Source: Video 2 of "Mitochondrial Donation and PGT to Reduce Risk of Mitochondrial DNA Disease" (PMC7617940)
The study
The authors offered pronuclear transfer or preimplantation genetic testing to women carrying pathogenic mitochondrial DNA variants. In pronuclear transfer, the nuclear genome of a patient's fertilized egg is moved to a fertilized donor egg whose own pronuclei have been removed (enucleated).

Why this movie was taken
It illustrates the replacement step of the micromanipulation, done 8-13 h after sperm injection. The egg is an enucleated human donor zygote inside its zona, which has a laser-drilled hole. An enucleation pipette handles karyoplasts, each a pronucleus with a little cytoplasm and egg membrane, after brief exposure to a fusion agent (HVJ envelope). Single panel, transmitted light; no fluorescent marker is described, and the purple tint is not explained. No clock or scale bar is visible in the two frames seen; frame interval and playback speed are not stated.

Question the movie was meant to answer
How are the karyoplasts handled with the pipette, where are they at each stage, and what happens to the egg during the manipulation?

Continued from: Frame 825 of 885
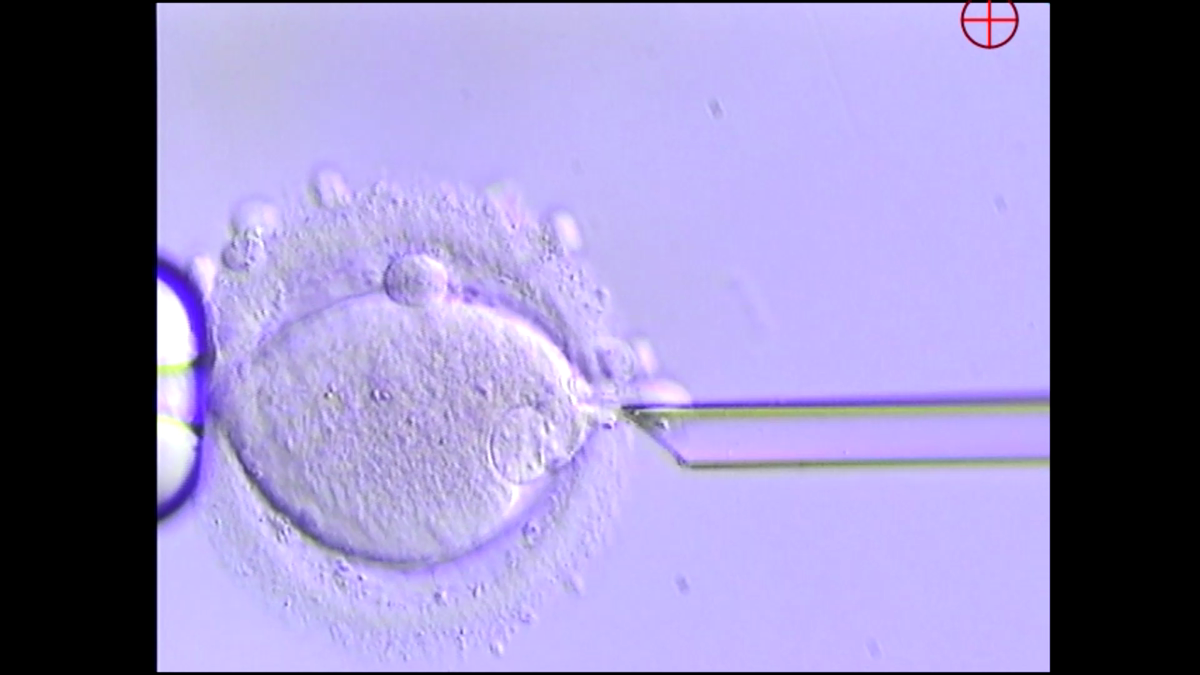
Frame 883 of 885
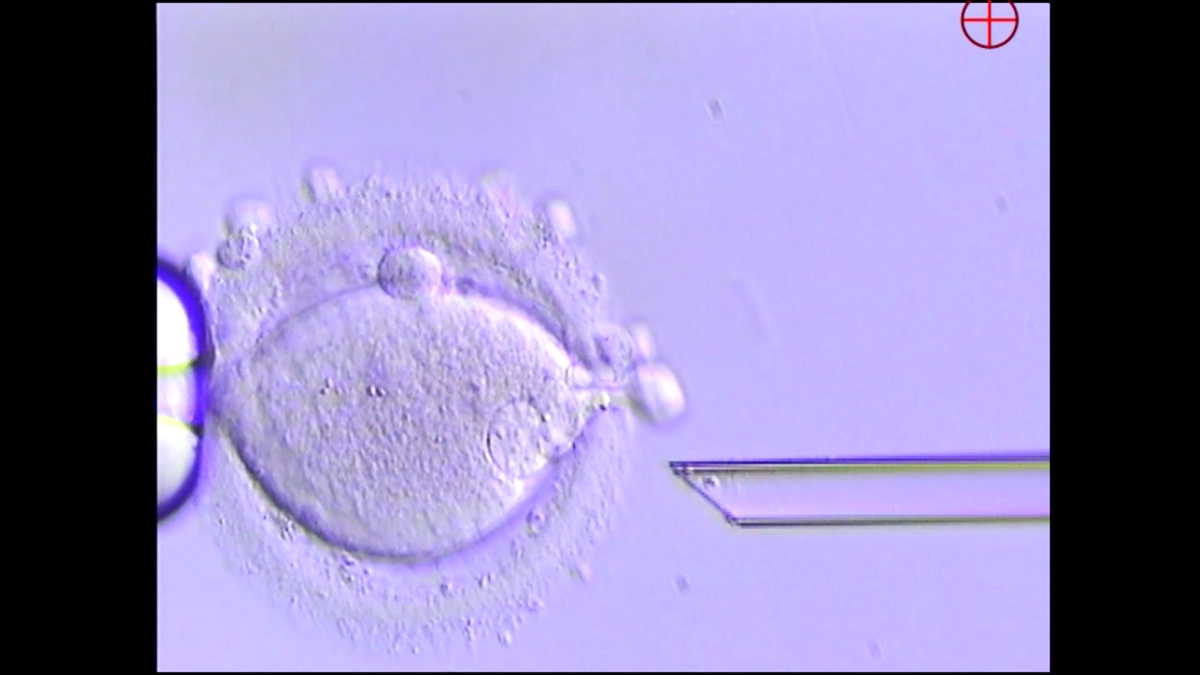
The donor egg now holds both patient karyoplasts without support from the pipette. The pipette leaves quickly, passes out of view and returns beside the egg without touching it. The first karyoplast stays just inside the egg margin, still a smooth oval with several internal bodies. The second remains against it at the margin, though its outline is harder to follow. Neither is expelled, so the soft cytoplast probably retains them in its recess, with HVJ envelope expected to act at the membrane contacts. The movie ends with no identifiable fusion.

As the glass departs, the small piece on the strand beside the egg is pulled outward and then springs back. Some sticky membrane or cytoplasm was therefore probably still linking it to the tip, and the link gave way without dislodging the karyoplasts.

With the glass gone, the herniated bulb is seen unobstructed on a thin neck. It is only half to three-fifths of its original diameter, so the shaft had been hiding part of it but cannot explain its small size. Much of its cytoplasm has probably returned to the egg or been shed. The cytoplast stays lemon-shaped, so the neck and a slowly relaxing cortex probably hold that form. The egg continues a slight, slow turn about its holder, without visible leakage.

A small sphere moves with the bevel, probably a cytoplasmic fragment; it is too small to be a karyoplast.

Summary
A donor zygote without pronuclei supplies cytoplasm and mitochondria, and the karyoplasts supply the patient couple's nuclear genome. HVJ envelope should then fuse their membranes. Frame numbers are used because real timing is unknown.

The egg starts intact, with a bulb of cytoplasm outside the zona opening (frame 1), probably left by enucleation, since the authors' removal movie shows a similar neck drawn out. Two probable karyoplasts slide along the pipette (113-203) and reach the opening separated by fluid (289-291). By 363 the pipette has indented the cytoplast, which yields locally; it then also turns about its holder. Meanwhile the bulb narrows to a little over half its width. The first karyoplast begins to emerge by 509 and is mostly out by 621, but a small rear lobe stalls inside the bevel until the second comes up behind it (about 640). The second is largely out by 765, its rear lobe staying in the bevel until about 791. As the pipette withdraws (801-825), the soft cytoplast closes in and retains both near its surface.

At 883 the egg has almost regained its starting orientation. The bulb is clearly smaller than in frame 1 and its neck thinner. Overlap with the shaft hid some of it, but cytoplasm was probably also returned to the egg or lost.

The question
The movie answers this partly. It shows handling clearly: two karyoplasts are carried in one pipette, kept apart by fluid (291), brought in through the zona opening (363-395), released one behind the other, apparently by gentle pressure combined with withdrawal (509-791), and left side by side near the egg margin (801-883). This fits the authors' legend, which says they are placed together under the zona. The second's outline is less certain than the first's.

The egg deforms, tilts and recovers without visible leakage or collapse, although the bulb shrinks. The movie does not show whether the membrane was folded inward or briefly punctured, whether fusion occurred, or how much patient mitochondrial DNA was transferred. In related work, pronuclei are pinched off without piercing the membrane [PMC4359624], and karyoplasts soaked in inactivated Sendai virus (the HVJ virus) are placed in the perivitelline space and checked for fusion 20-30 minutes later [PMC11549291]. HVJ exposure here happens out of view.

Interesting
First, the herniated bulb shrinks to between half and three-fifths of its original diameter, or about a third of its projected area. Much of the narrowing comes while the pipette pushes in (291-363), which suits drainage back into the egg. Fragments may also have pinched off: a small piece left near the neck is tugged outward and recoils as the pipette leaves (837-847). I am confident of the shrinkage, because defocus would blur an outline wider, but not of the cause. Volume imaging with a membrane dye could distinguish these, using donated research zygotes.

Second, the cytoplasm ahead of the bevel shifts less than the bevel itself, and the zona and polar body return almost to their starting positions. The inner cytoplasm may behave as a gel beneath a soft cortex. My confidence is low: the central granule pattern no longer clearly matches between start and end, though tilting out of focus could also cause that. Particle tracking in three dimensions, with and without cytoskeletal inhibitors, would test it.

Third, the karyoplasts are elongated in the bore. After release the first becomes a shorter, broader oval and is no longer stretched along the bore axis, with internal bodies still visible. Its envelope and probable nucleolar precursors may tolerate squeezing. The change of shape is clear; nuclear integrity is uncertain. Imaging lamin and DNA damage markers after transfer, beside unmanipulated controls, would test it.

